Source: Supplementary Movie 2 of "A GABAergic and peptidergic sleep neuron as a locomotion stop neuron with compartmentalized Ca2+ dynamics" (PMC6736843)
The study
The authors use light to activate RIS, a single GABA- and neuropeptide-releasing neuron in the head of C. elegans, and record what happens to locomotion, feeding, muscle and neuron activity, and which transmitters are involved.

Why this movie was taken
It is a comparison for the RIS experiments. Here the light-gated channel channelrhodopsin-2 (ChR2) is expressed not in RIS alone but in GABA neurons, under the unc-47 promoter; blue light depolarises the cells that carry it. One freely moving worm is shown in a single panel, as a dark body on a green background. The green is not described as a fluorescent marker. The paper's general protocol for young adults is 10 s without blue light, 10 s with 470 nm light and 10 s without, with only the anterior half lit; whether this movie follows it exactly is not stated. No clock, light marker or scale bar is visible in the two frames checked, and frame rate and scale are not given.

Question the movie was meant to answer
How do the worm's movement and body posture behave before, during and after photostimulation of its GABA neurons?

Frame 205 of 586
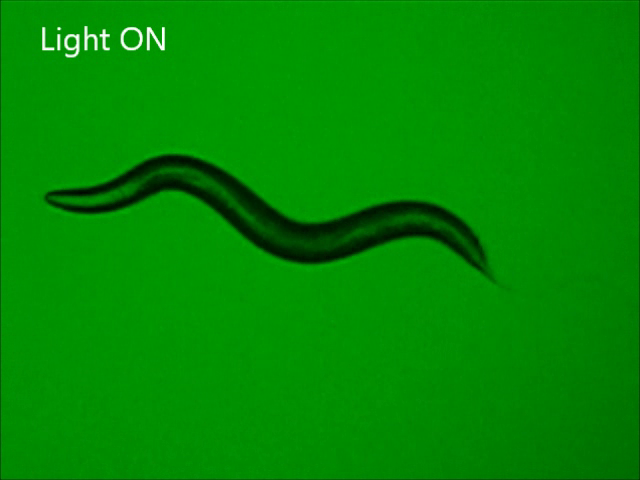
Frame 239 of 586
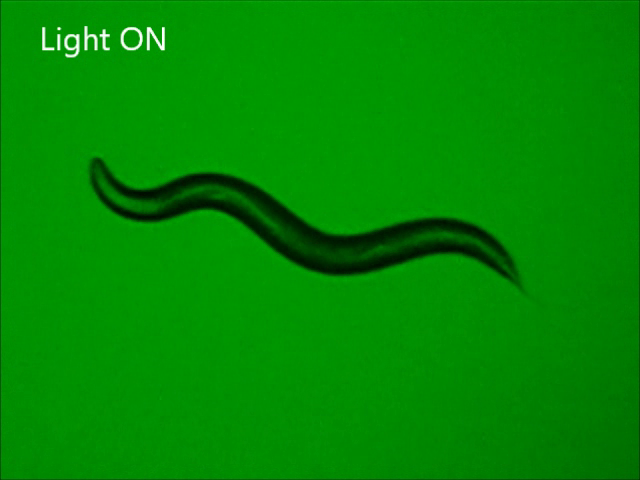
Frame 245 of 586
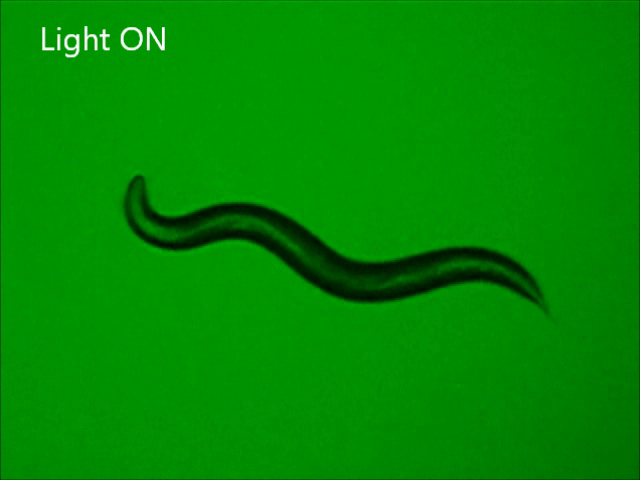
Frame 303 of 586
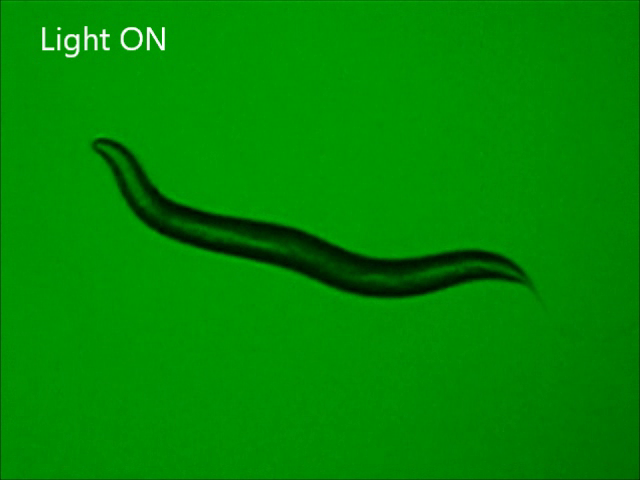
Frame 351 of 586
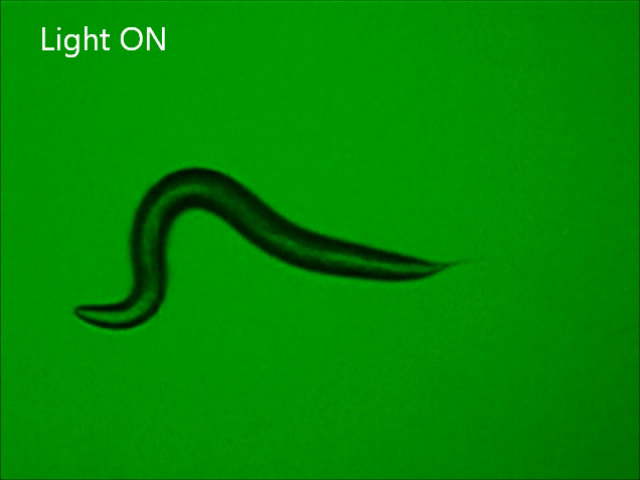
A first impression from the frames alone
Long head half-cycles after light onset nearly all fall on the same side of the body. Seen: before light, the head spends about 25 frames on each side. From light onset it stays on one side far longer: about 205-298, about 395-446, and about 478-525, the last mostly still lit. A visit near 340-372 lasts about 30 frames. Visits to the opposite side last roughly 20-40 frames (about 300-338, 373-393, 447-477, 526-543). The notes treat these long cycles as irregular rhythm, but taken in order they look one-sided. Established: dorsal and ventral muscle receive GABA from different D-type cells (DD and VD), and the four RME cells also differ in their muscle targets. Inference: ChR2 expression, transmitter stores or escape from inhibition could differ between the two sides, giving a dorsoventral bias and not a general slowing. Course correction is a strong alternative, because the deep opposite-side bend at 319-351 turned the worm's heading and later turns could be bringing it back. Only a few cycles in one worm.

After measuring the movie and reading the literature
Stimulated worm's head lingers on one side
In the one worm filmed, the head stayed bent to one side for longer than to the other after light activated its GABA neurons, but this comes from the pause itself plus two later swings, one of them mostly after the light went off, so it does not show that light weakens one side of the body.

A worm crawls by swinging its head and passing each bend down the body. This worm's GABA neurons carry a light-gated channel. The first reader proposed that, from light onset, the head lingers on one side, perhaps because GABA acts unequally on the two sides. The tests that claim needs - more worms, a known ventral side, unlit and no-retinal controls - cannot be run here: one worm, one light period, no other movie of this strain, and no identifiable vulva.

What is seen. The midline trace confirms unequal visits. After the pause the long side lasts 35, 54, 46 and 31 frames and the other 31, 20, 28 and 27; it is longer in 7 of 7 neighbouring comparisons. But the 110-frame visit is the locomotion stop itself, and the visit at 474-520 is mostly after the light ends at 485. Only two long-side visits after the pause lie wholly in light. Measured from the worm's pre-light curvature offset, two of four visits remain long and the other two are ordinary; the permutation p rises from 0.057 to 0.20. The difference is strong in the anterior 19%, absent from 19 to 51%, and weakly present again at 51-67%.

During the stop the head kept making small flexions on one side. Its bending speed halved, while neck and body fell to 13-27%. The head was crossing the midline when the light label appeared.

My preferred account, an ordinary stop followed by irregular or steering swings, is an inference. For it: after a deep opposite bend the heading moved about 43 degrees, then returned to about 25. Against it: little of that return falls in the longest moving visit; the head's average offset stays larger than before light; and in Movie 1 the head changed side shortly after light onset, before stopping, so the side at onset does not settle where it is held. Unequal action of the RME head neurons is unproven, not excluded.

The paper reports the transient stop and uncoordinated recovery, citing this movie, and gives no side analysis in the text, supplements or figures opened. The nearest study I opened measured head-bend amplitude during RME stimulation; another found a dorsal head bias from AS motor neurons.

Conclusion: the unequal dwell is visible in one worm. A light-driven dorsoventral bias is not supported.

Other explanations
(a) Unequal GABA action on the two sides of the head (RME output or uneven ChR2), about 12%. For: 7 of 7 raw comparisons; strongest in the anterior 19%; offset larger than before light; RMED and RMEV inhibit opposite quadrants. Against: p = 0.20 after removing the pre-light offset; one of the two long visits is mostly unlit; ventral side unknown.
(b) Unequal cord D-type neurons (DD v VD), about 3%. For: ratio 1.21-1.38 at 51-67%. Against: no difference at 19-51%; illumination in the paper's protocol was of the anterior half, though whether this movie used it is not stated.
(c) Pre-existing curve or chance in an irregular slow rhythm, about 18%. For: pre-light 28 v 23 and 18; pre-light curvature offset -1.55; Movie 1 half-cycles 27-81 frames after release. Against: fewer than two unlit cycles.
(d) Tracking artefact, about 2%. Against: visible by eye, adjacent bands agree, threshold has almost no effect. The choice of zero line does matter (ratio 1.57 falls to 1.16 as it moves from 0 to -3).

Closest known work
Nearest: PMC4854516 (Shen 2016, passages opened). Same: ChR2 in GABA neurons with light on head RME cells and measurement of head bending. Differs: RIS ablated; measures amplitude (standard deviation of anterior ~18% curvature) and speed; no time per side in the passages read. What would be left as new is the one-sided dwell, seen in one worm and not established.
PMC6736843 (source, opened): same movie; stop and uncoordinated recovery, no side analysis.
PMC6173582 (Tolstenkov 2018, passages opened): stimulating AS cholinergic neurons biases head bending dorsally and makes worms circle; a known light-driven bias from a different class.
PMC8560089 (Ji 2021, passages opened): response to 0.1 s head muscle inhibition depends on phase of the head rhythm.
PMC5780042 (Fouad 2018, passages opened): blocking the neck stops head waves passing back and separates head and body rhythms.
PMC7986531 (Deng 2021, passages opened): silencing GABA neurons slows undulation; opposite manipulation.
PMC6010301 (abstract in search only): SMDD head steering.

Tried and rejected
Ventral side from straightened images: no vulva identified with confidence. Movie 7 as an unlit baseline: anatomical offset of the RIS axon makes the zero line arbitrary; not used. First Movie 1 tracker returned nothing; redone. My earlier statement that the difference is confined to the anterior fifth is withdrawn: it reappears weakly at 51-67%. 'Side at light onset decides the held side' is rejected by Movie 1. GABA-B work on recovery from GABA photostimulation was searched for and not found in this index.

